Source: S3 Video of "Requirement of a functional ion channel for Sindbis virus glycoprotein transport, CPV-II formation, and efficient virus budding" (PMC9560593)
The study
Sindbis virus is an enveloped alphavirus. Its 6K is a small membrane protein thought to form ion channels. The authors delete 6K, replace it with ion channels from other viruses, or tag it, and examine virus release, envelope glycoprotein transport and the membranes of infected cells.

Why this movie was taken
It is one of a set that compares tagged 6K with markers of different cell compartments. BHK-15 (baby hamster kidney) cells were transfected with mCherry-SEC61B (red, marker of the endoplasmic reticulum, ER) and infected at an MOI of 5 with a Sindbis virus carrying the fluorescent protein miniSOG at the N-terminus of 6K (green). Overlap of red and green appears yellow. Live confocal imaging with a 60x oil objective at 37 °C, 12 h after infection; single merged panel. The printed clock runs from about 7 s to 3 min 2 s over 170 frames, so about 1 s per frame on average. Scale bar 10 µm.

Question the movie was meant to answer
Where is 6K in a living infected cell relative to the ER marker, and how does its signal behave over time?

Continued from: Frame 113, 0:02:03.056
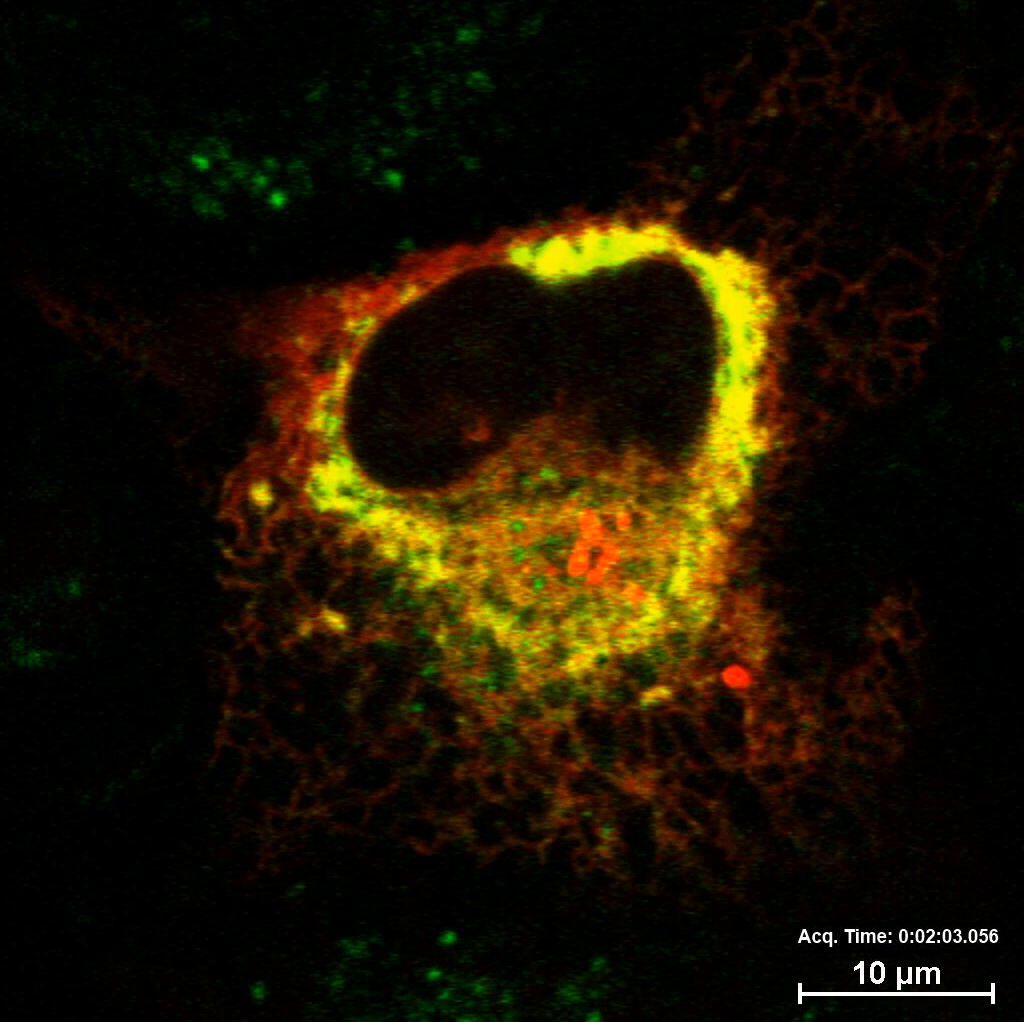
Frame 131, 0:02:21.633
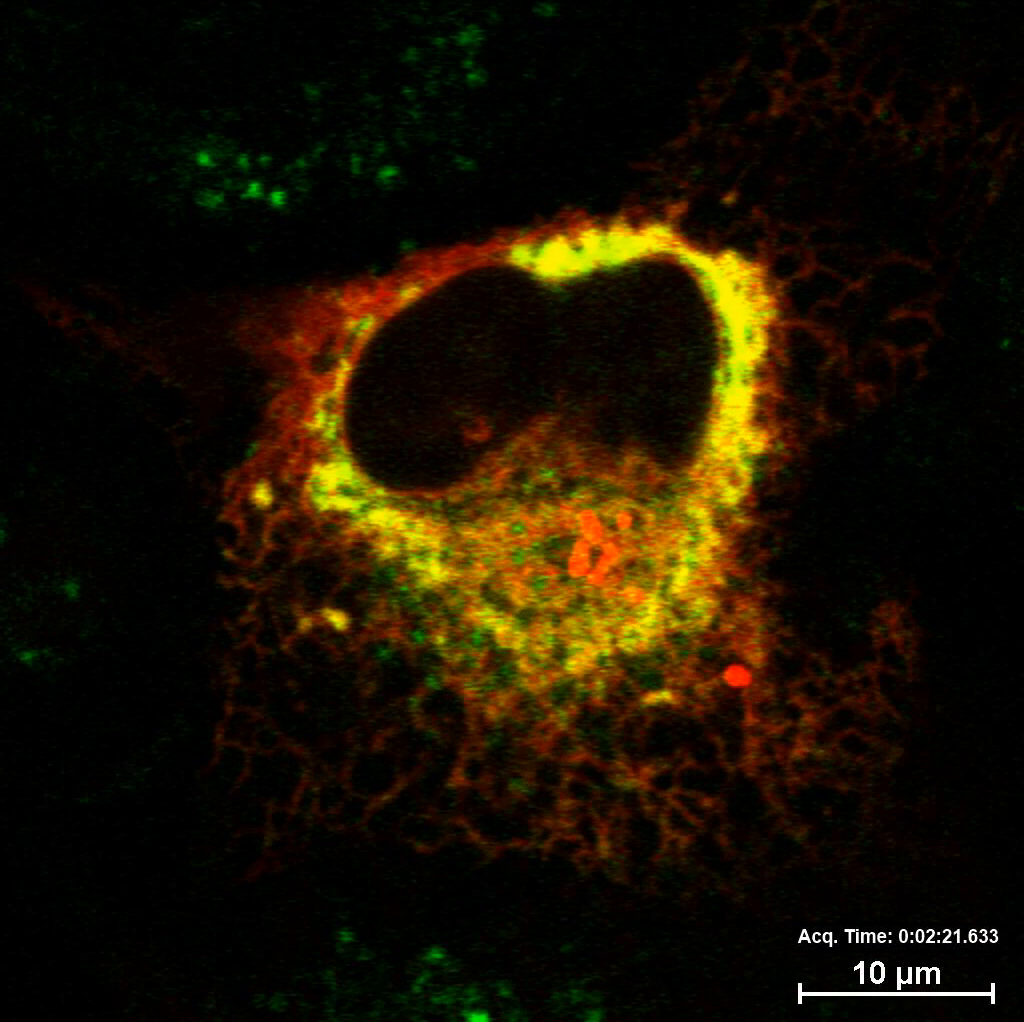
The infected cell is again reshaping its ER more than redistributing its 6K. The SEC61B-poor gap already open outside the dense pool's flank rounds up and widens to about 2 µm as tubules close around it, mainly in the second half of these 18 s. More polygons open farther down. Sliding and fusing tubules probably do this, since the nearby dual-labelled bodies and SEC61B rings hold position, which argues against a large focus shift.

The 6K spot outside the pool's flank comes to lie on the gap's rim. It shifts only about 0.4 µm, but it dims in the first 6 s and then recovers, which suggests a tethered compartment bobbing through the focal plane. A neighbouring spot nearer the pool, followable for some 40 s, creeps about 0.6 µm outward to the edge of the same gap, as if displaced with the tubules. The outermost spot fades within about 5 s and another appears late among the tubules, without a linking path.

The cup's 6K spots persist, supporting anchored compartments. The main pool keeps its place while its 6K signal drops by a further few percent.

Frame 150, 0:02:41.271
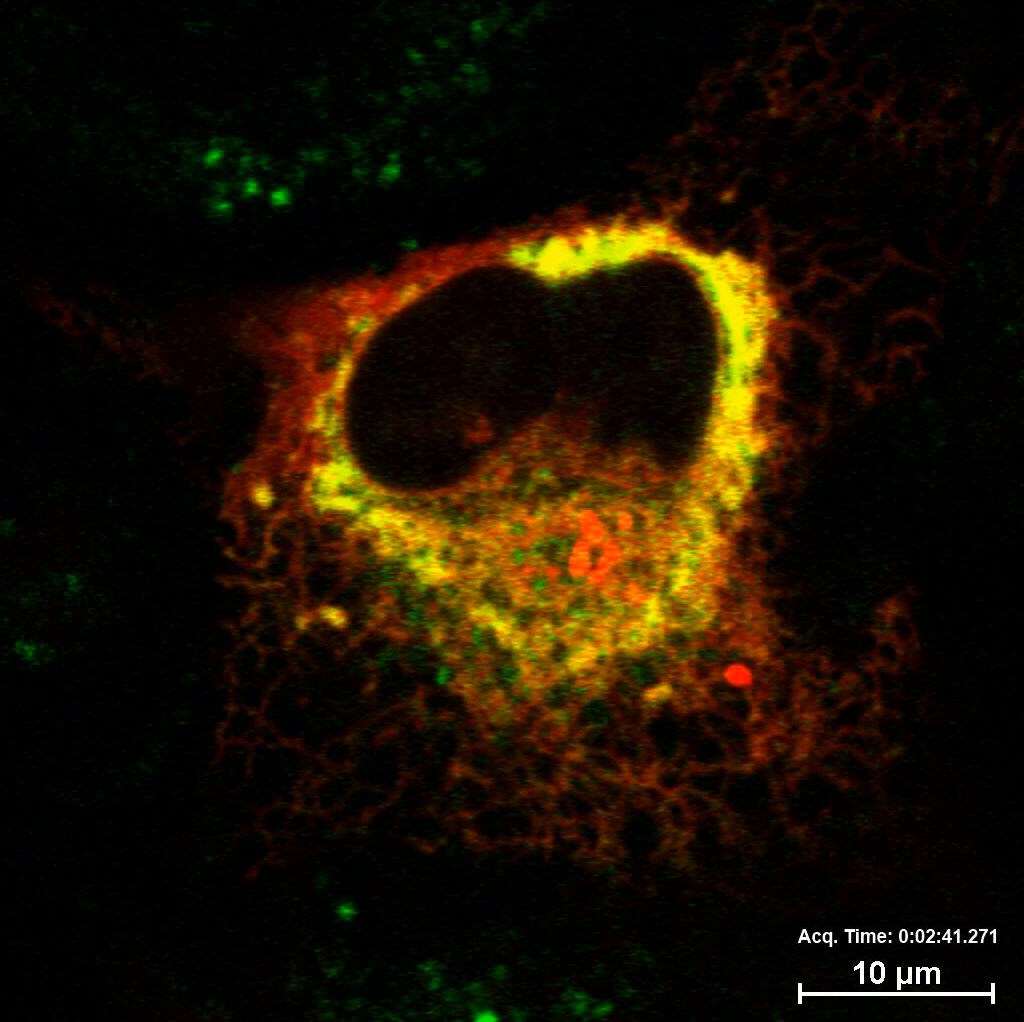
The infected cell gives its best evidence yet that a small share of 6K sits in compartments apart from the ER network. The 6K spot on the gap's rim fades within about 6 s, but its neighbour nearer the pool persists and can now be followed for about a minute. It becomes brighter and more compact in the first third of these 20 s, then slides about 0.5 µm along the pool's edge, slightly inward, while the SEC61B tubules around the gap lose their rounded outline and redraw. That slow, direction-changing path fits an endosome or tethered compartment better than an outbound carrier, though brightening may reflect focus.

A faint 6K haze about 1-1.5 µm across, in a SEC61B-poor space below the pool, shifts about 1 µm inward and settles at the pool's lowest margin by the middle of the interval. It could be a vacuole; in other alphavirus infections, Golgi-derived vacuoles 1-2 µm long carry viral glycoproteins (PMC8399458), but that identity is a guess.

The cup's 6K spots have now held position for over two minutes, supporting anchored compartments. The main perinuclear pool stays in place and continues to dim while SEC61B holds.

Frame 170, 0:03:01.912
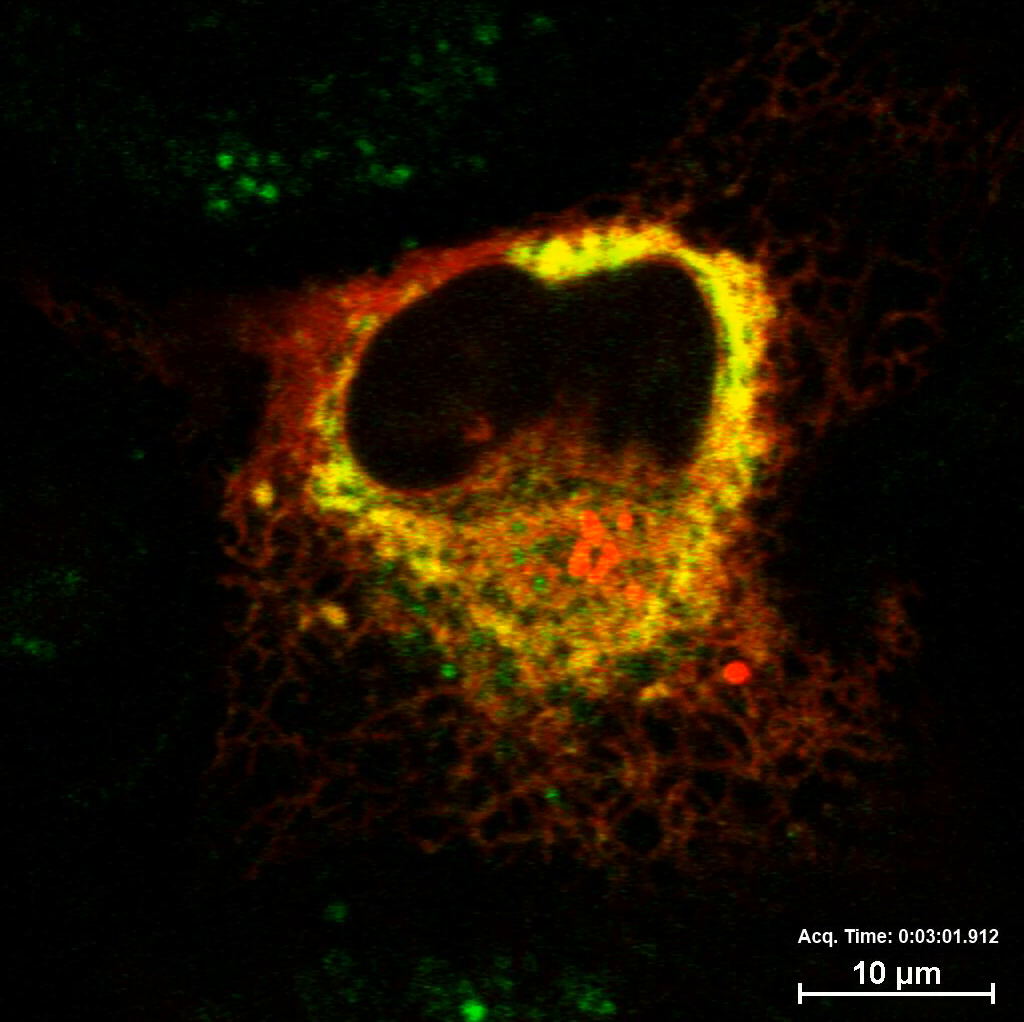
The infected cell ends the movie with its 6K distribution intact but its 6K signal reduced: most still lies in dense perinuclear ER, at roughly half its starting brightness, and a small share lies in SEC61B-poor spots. SEC61B is unchanged, and tubules, dense ER and the 6K-poor flank have all lost a similar fraction, which points to miniSOG bleaching rather than export. The cup's 6K spots have stayed beside the SEC61B rings for over two and a half minutes, as expected of anchored compartments. The spot outside the pool's flank shifts about 0.5 µm, again inward, and brightens, which further weakens the outbound-carrier reading.

A different 6K spot appears about 5 µm beyond the pool, among peripheral tubules, in the last 6 s and brightens without moving. It could be a carrier that paused there, but no approach was seen, and brightening in place suits entry into focus at least as well. The haze at the pool's lowest margin persists with little movement, without showing what it is.

Peripheral SEC61B tubules still redraw polygons without gaining 6K. Three minutes show a stable distribution, but cannot separate retention from balanced synthesis and export.

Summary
In this infected BHK cell, SEC61B marks the ER, where other work shows the 6K-containing polyprotein is inserted and cut. At 0:07, most 6K signal lies with SEC61B in dense perinuclear ER. Peripheral tubules carry little, and one flank of the nucleus is SEC61B-rich but 6K-poor. This pattern lasts to 3:02. The tubules keep redrawing polygons throughout, notably below the pool by 1:29 and around a gap at its flank by 2:21, so the ER stays dynamic late in infection.

A minor share sits in SEC61B-poor spots. Those beside the nuclear indentation hold position from the first seconds to the end. Outer spots come and go; the best-followed one creeps 1.3 µm outward from 0:37 to 1:10, and another stays near the pool's flank from about 1:41 to the end.

The 6K signal falls steadily, by 44-52% in dense ER, tubules and the 6K-poor flank, while SEC61B in dense ER changes by about 1%. Such even fading with no matching gain elsewhere suggests miniSOG bleaching, though some export or degradation cannot be excluded. In the paper's dual-tagged virus movie, the miniSOG signal likewise fades far faster than mCherry-E2. Steady distribution is supported; steady amount is not.

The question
The movie answers partly. On location it is fairly clear: most detected 6K overlaps SEC61B in perinuclear ER, but in unequal proportions, with small SEC61B-poor spots besides (0:07, 0:53, 3:02). This agrees with tagged chikungunya 6K expressed alone, which is mostly in ER and partly in Golgi (PMC6655611). Near-saturated early signal and limited resolution mean that overlap does not prove shared membrane.

On behaviour it is weaker. The main pool keeps its place while its signal fades (0:07 versus 3:02), tubules remodel without gaining 6K (1:29, 2:21), and some spots stay anchored. No spot was followed from ER to Golgi or plasma membrane; the outward creep, at about 0.04 µm/s, is too slow for a typical carrier run. Three minutes in one plane of one cell cannot separate retention from balanced synthesis and export, or free 6K from tagged precursor or TF.

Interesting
1. The 6K-poor flank of the perinuclear ER persists for three minutes. 6K may be held in specialised or poorly connected ER, or that flank may be a separate sheet. The pattern is clear; the cause is uncertain. Test with FRAP across the boundary and miniSOG-based electron microscopy.

2. The SEC61B-rich rings and the round body beyond the dense ER barely move and are poor in 6K relative to SEC61B. They could be ER whorls from overexpression, or lysosomes holding acid-resistant mCherry after ER turnover. Confidence in either is low. Test with LAMP1 and LysoTracker, uninfected transfected cells, and endogenous SEC61B staining.

3. Spots beside the nuclear indentation keep their excess signal while ER 6K halves, and neighbouring cells' spots lose only about a tenth. A few miniSOG-only spots also outlast the fade in the dual-tagged virus movie. This could mean a separately supplied 6K pool, slower bleaching in that compartment, or flavin autofluorescence. Confidence in the difference is fairly high; its cause is open. Test with untagged virus, bleach-corrected low-light imaging, Golgi and endosome markers, and FLIP.

